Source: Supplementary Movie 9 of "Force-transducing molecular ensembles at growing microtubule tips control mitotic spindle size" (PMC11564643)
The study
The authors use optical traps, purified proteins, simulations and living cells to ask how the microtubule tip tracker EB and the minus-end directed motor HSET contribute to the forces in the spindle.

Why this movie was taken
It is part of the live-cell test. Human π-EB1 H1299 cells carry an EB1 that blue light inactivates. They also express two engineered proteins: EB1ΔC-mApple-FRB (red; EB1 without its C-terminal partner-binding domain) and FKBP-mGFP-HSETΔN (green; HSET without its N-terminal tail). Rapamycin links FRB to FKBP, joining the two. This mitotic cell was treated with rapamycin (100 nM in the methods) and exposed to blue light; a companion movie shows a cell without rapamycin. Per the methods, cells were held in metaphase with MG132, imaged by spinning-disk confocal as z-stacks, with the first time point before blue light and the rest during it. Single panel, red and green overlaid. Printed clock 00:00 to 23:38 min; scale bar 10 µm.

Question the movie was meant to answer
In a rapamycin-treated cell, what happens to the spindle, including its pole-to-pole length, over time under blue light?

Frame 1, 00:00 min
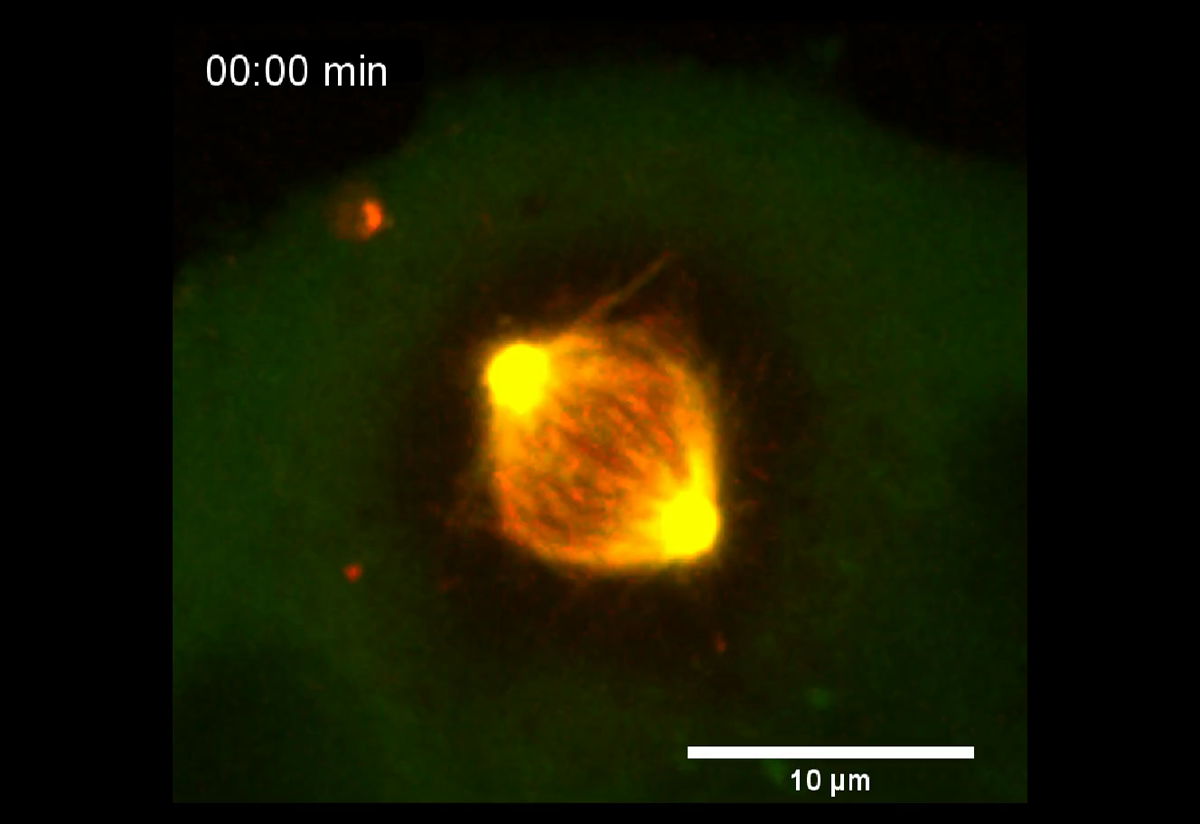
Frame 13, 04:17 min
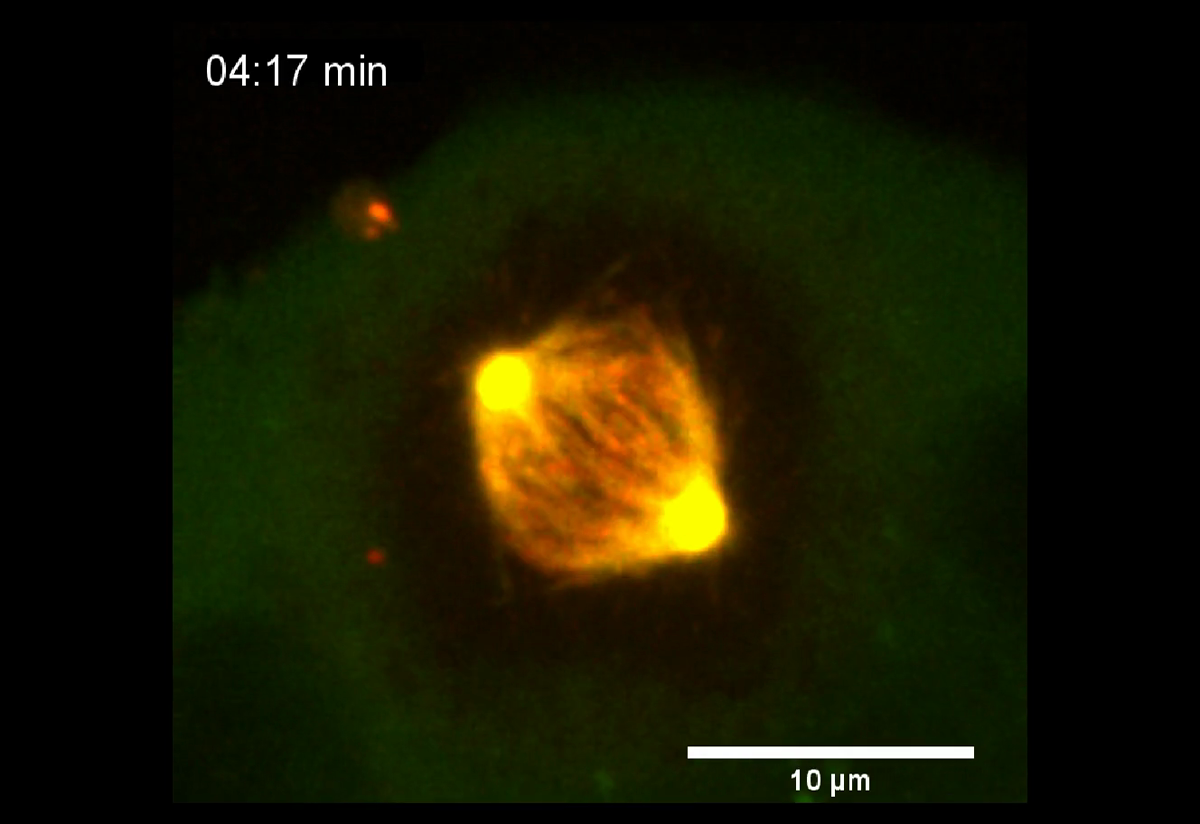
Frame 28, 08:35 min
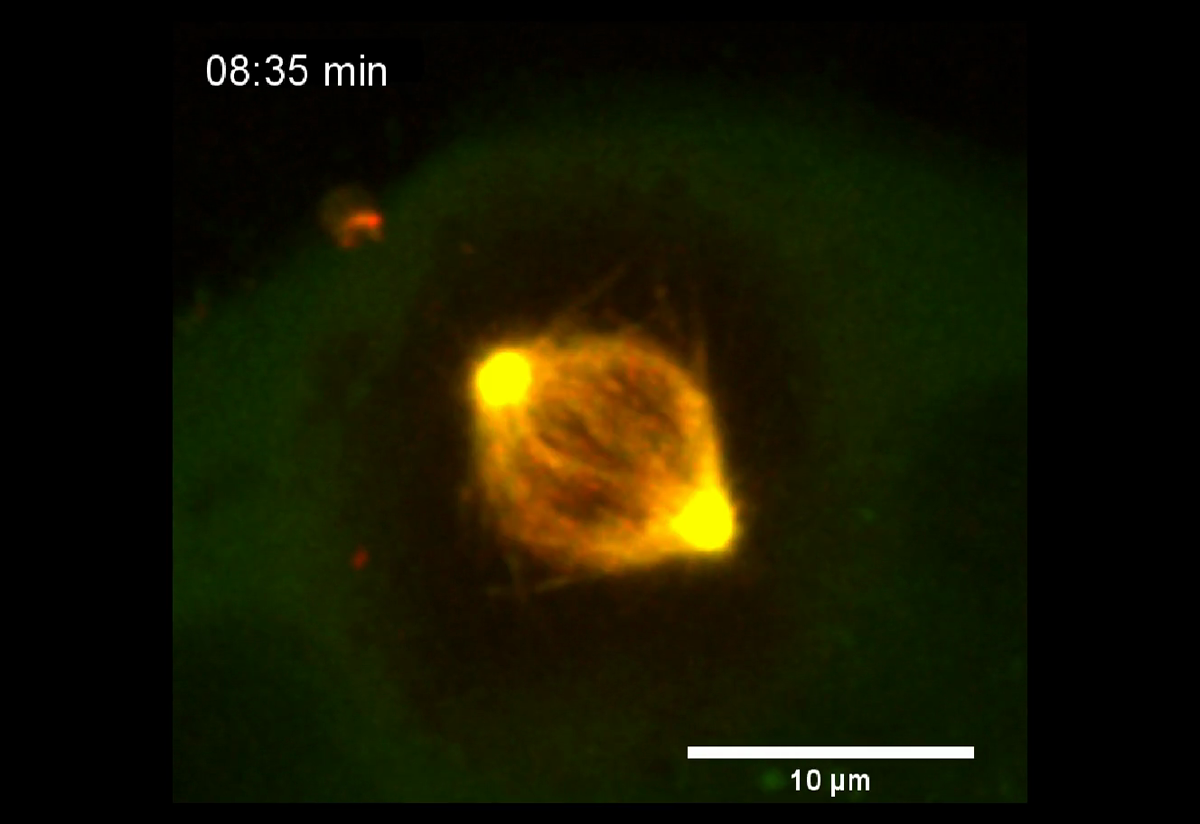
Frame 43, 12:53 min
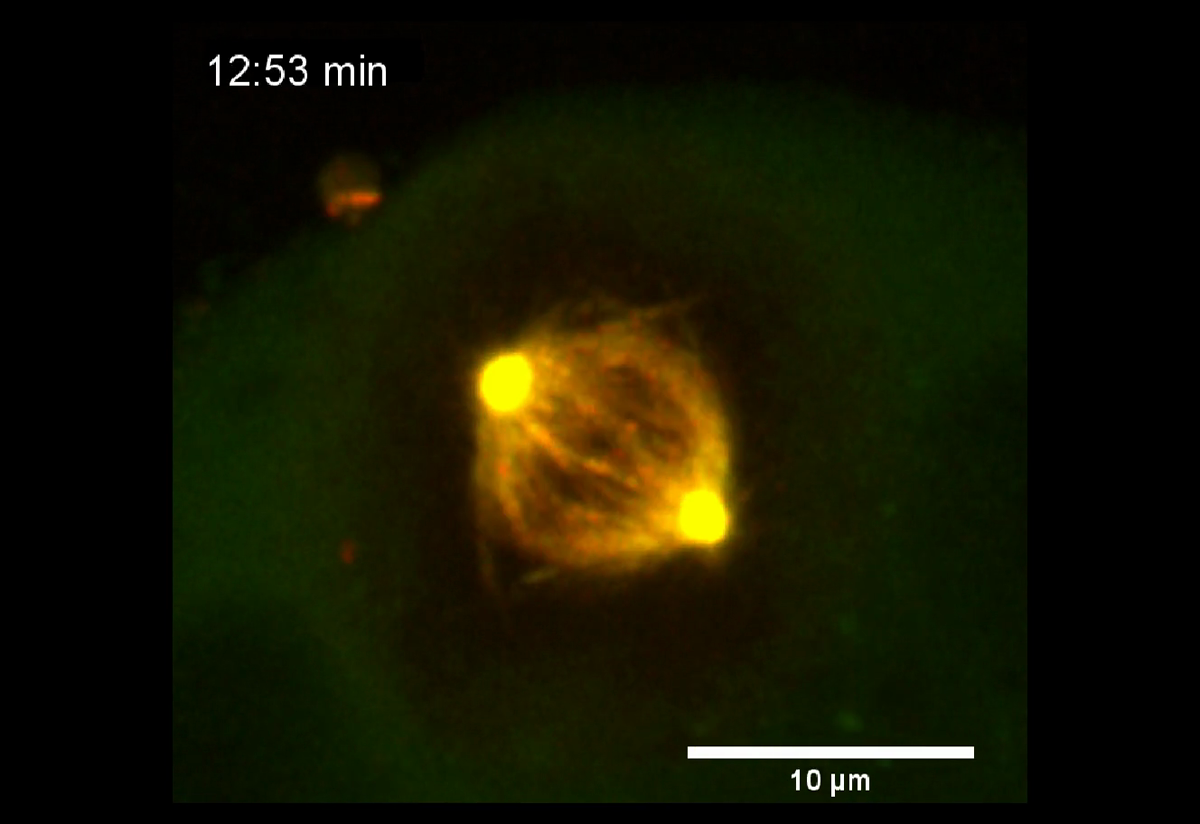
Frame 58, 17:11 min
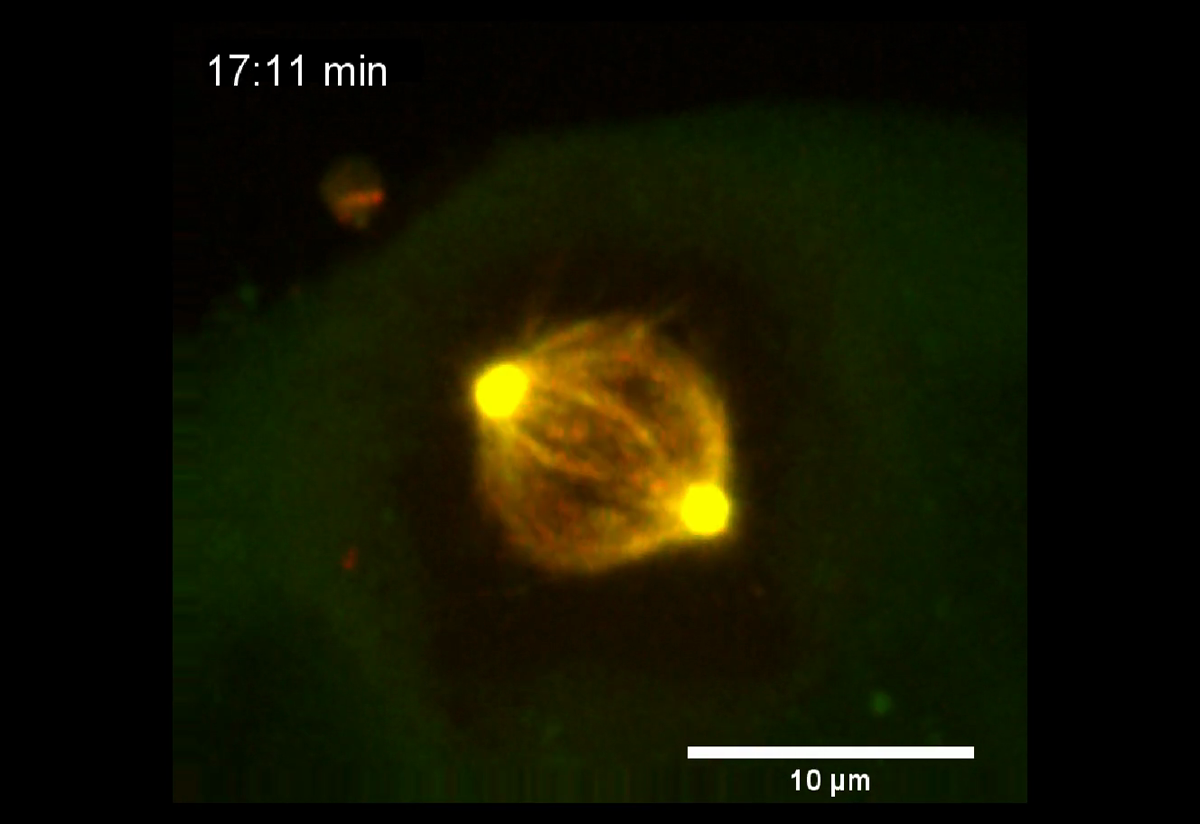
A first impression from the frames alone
Spindle length survives the loss of most astral EB1ΔC specks. The poles stay about 8 µm apart for more than 20 min of light (7.7 µm at 00:00, 8.2-8.6 µm later), yet the EB1ΔC specks around the spindle fall by more than half by 02:08 and stay sparse. Other work attributes shortening after π-EB1 inactivation to lost cortical force on astral microtubules. EB1ΔC cannot recruit EB1's usual C-terminal partners, so the HSETΔN-EB1ΔC link may support length from inside the spindle without restoring astral pulling. The movie does not measure force direction, and this is one cell.

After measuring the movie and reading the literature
Spindle keeps its length as outer specks fade
In one dividing cell where a tip-binding protein and a motor were chemically joined, the spindle did not shorten under blue light. The brightest tip-protein specks around it became fewer, but the movie does not show whether the outer microtubules or their pulling force were lost.

First, what cannot be tested: the movie has no independent microtubule label, no force measurement, no dynein or ablation test, no motor-dead HSETΔN and no depth information. The claim that length is held from inside the spindle without astral pulling is therefore undecidable here.

What is seen is one cell. Blue light disables π-EB1, and spindles in these cells then shorten. With EB1ΔC joined to HSETΔN, 1 of 1 spindle did not shorten in 23 min, across 12 real time points. Pole centres move slightly apart, 7.6 to about 8.4 µm, even with near-equal-area blobs, but outer edges stay flat at 10.2-10.8 µm, so I do not claim lengthening. The same measurements show 1 of 1 control without rapamycin collapsing, 8.3 to 4.5 µm. Absolute values are unsafe: Fig. 5b gives the same fields a bar about 1.75 times shorter, and only that bar places these cells within the plotted lengths.

The speck loss is weaker. The brightest red specks go 15, 2, 7, 5, 7 and then dwindle; a more inclusive threshold goes 22, 14, 23, 15. The first time point has more dark noise peaks (8 against 2), and a far region has more weak maxima then (5 against 2). Spindle red bleaches by 36%. I accept a fall of the brightest far specks from five to none, one or two.

Fewer specks does not mean that astral microtubules or their pull are gone. Fibres in both colours still project late in the movie. EB1ΔC is not itself built to respond to light, so its loss from tips would be indirect. Slower growth is one route; interphase growth is attenuated in PMC9917429. Alternatively some red specks are the mCherry-tagged half of π-EB1 that H1299 clones carry in that paper; the source does not name the tag.

The internal-force idea is the authors' own. They report 26 paired rapamycin measurements without average change, midzone-only light with rescue in four cells, and discuss astral pulling openly. Passive crosslinking by the overexpressed pair remains possible.

Verdict: length maintenance confirmed in one cell and already published; speck loss partly confirmed and threshold-dependent; mechanism untested. Left as new is a speck count in one cell, which adds little. The scale-bar conflict is the most useful by-product.

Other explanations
A. The lost red specks are a light-released π-EB1 tag, not EB1ΔC. For: H1299 π-EB1 clones in PMC9917429 carry mCherry-Zdk1-EB1C, which leaves tips in blue light; specks at 00:00 have almost no green (median ratio 0.03). Against: the Methods only call the line a gift and name no tag; Movie 7 is shown in green. About 20%. Untested.

B. Noise, bleaching or focus explains most of the fall. For: anti-specks 8 to 2, threshold dependence, fewer weak far-region maxima after 00:00, late decline with bleaching. Against: no far-region maximum exceeds contrast 5 at 00:00 while five near-cell specks do; injected specks are all recovered. About 30% for most of it.

C. Astral microtubules and pulling persist, and EB1ΔC moves to lattice and poles. For: two-colour outer fibres persist. Against: few, and may be peripheral spindle bundles. About 35%; can coexist with A or B. Untested.

D. The linked, overexpressed pair holds length passively, with no motor push. For: heavy bundle and pole label. Against: unchanged growth rate (Supplementary Fig. 5b), which does not test crosslinking. About 30%. Untested.

E. Tilt hides shortening. Against: outer edges stay flat and centres move slightly apart, and the authors' all-section measurements show no average loss. About 5%.

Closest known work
Nearest: PMC11564643 (source, opened): same cell, same length result, same internal-force explanation. Left as new: only an astral speck count in one cell, which is threshold-dependent.

PMC9917429 (opened): light-sensitive EB1 knock-in; blue light releases the EB1 C-terminal half from tips and attenuates interphase growth in hiPSCs; H1299 clones carry mCherry-Zdk1-EB1C. Same tool; no spindle rescue.

PMC3244432 (opened): EB1 antibody or dominant-negative fragment injection; asymmetric pole movement; no HSET link.

Dema et al. 2022 Current Biology (not found in PMC search, not opened; title in PMC9917429's reference list, cited by the source): spindles shorten after EB1 inactivation, attributed to cortical force on astral microtubules.

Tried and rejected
76 frames as 76 samples: rejected, there are 12. Absolute length of 8 µm: rejected because of the scale-bar conflict. My earlier idea that blob shrinkage explains most of the apparent lengthening: near-equal-area centres still rise, but outer edges are flat, so lengthening is left undecided. Finding the native pixel grid from padded edge stripes: no clear period. Movie 8 far specks as a control: maxima close to minima, noise. 'More than half by 02:08': holds only for the brightest specks.

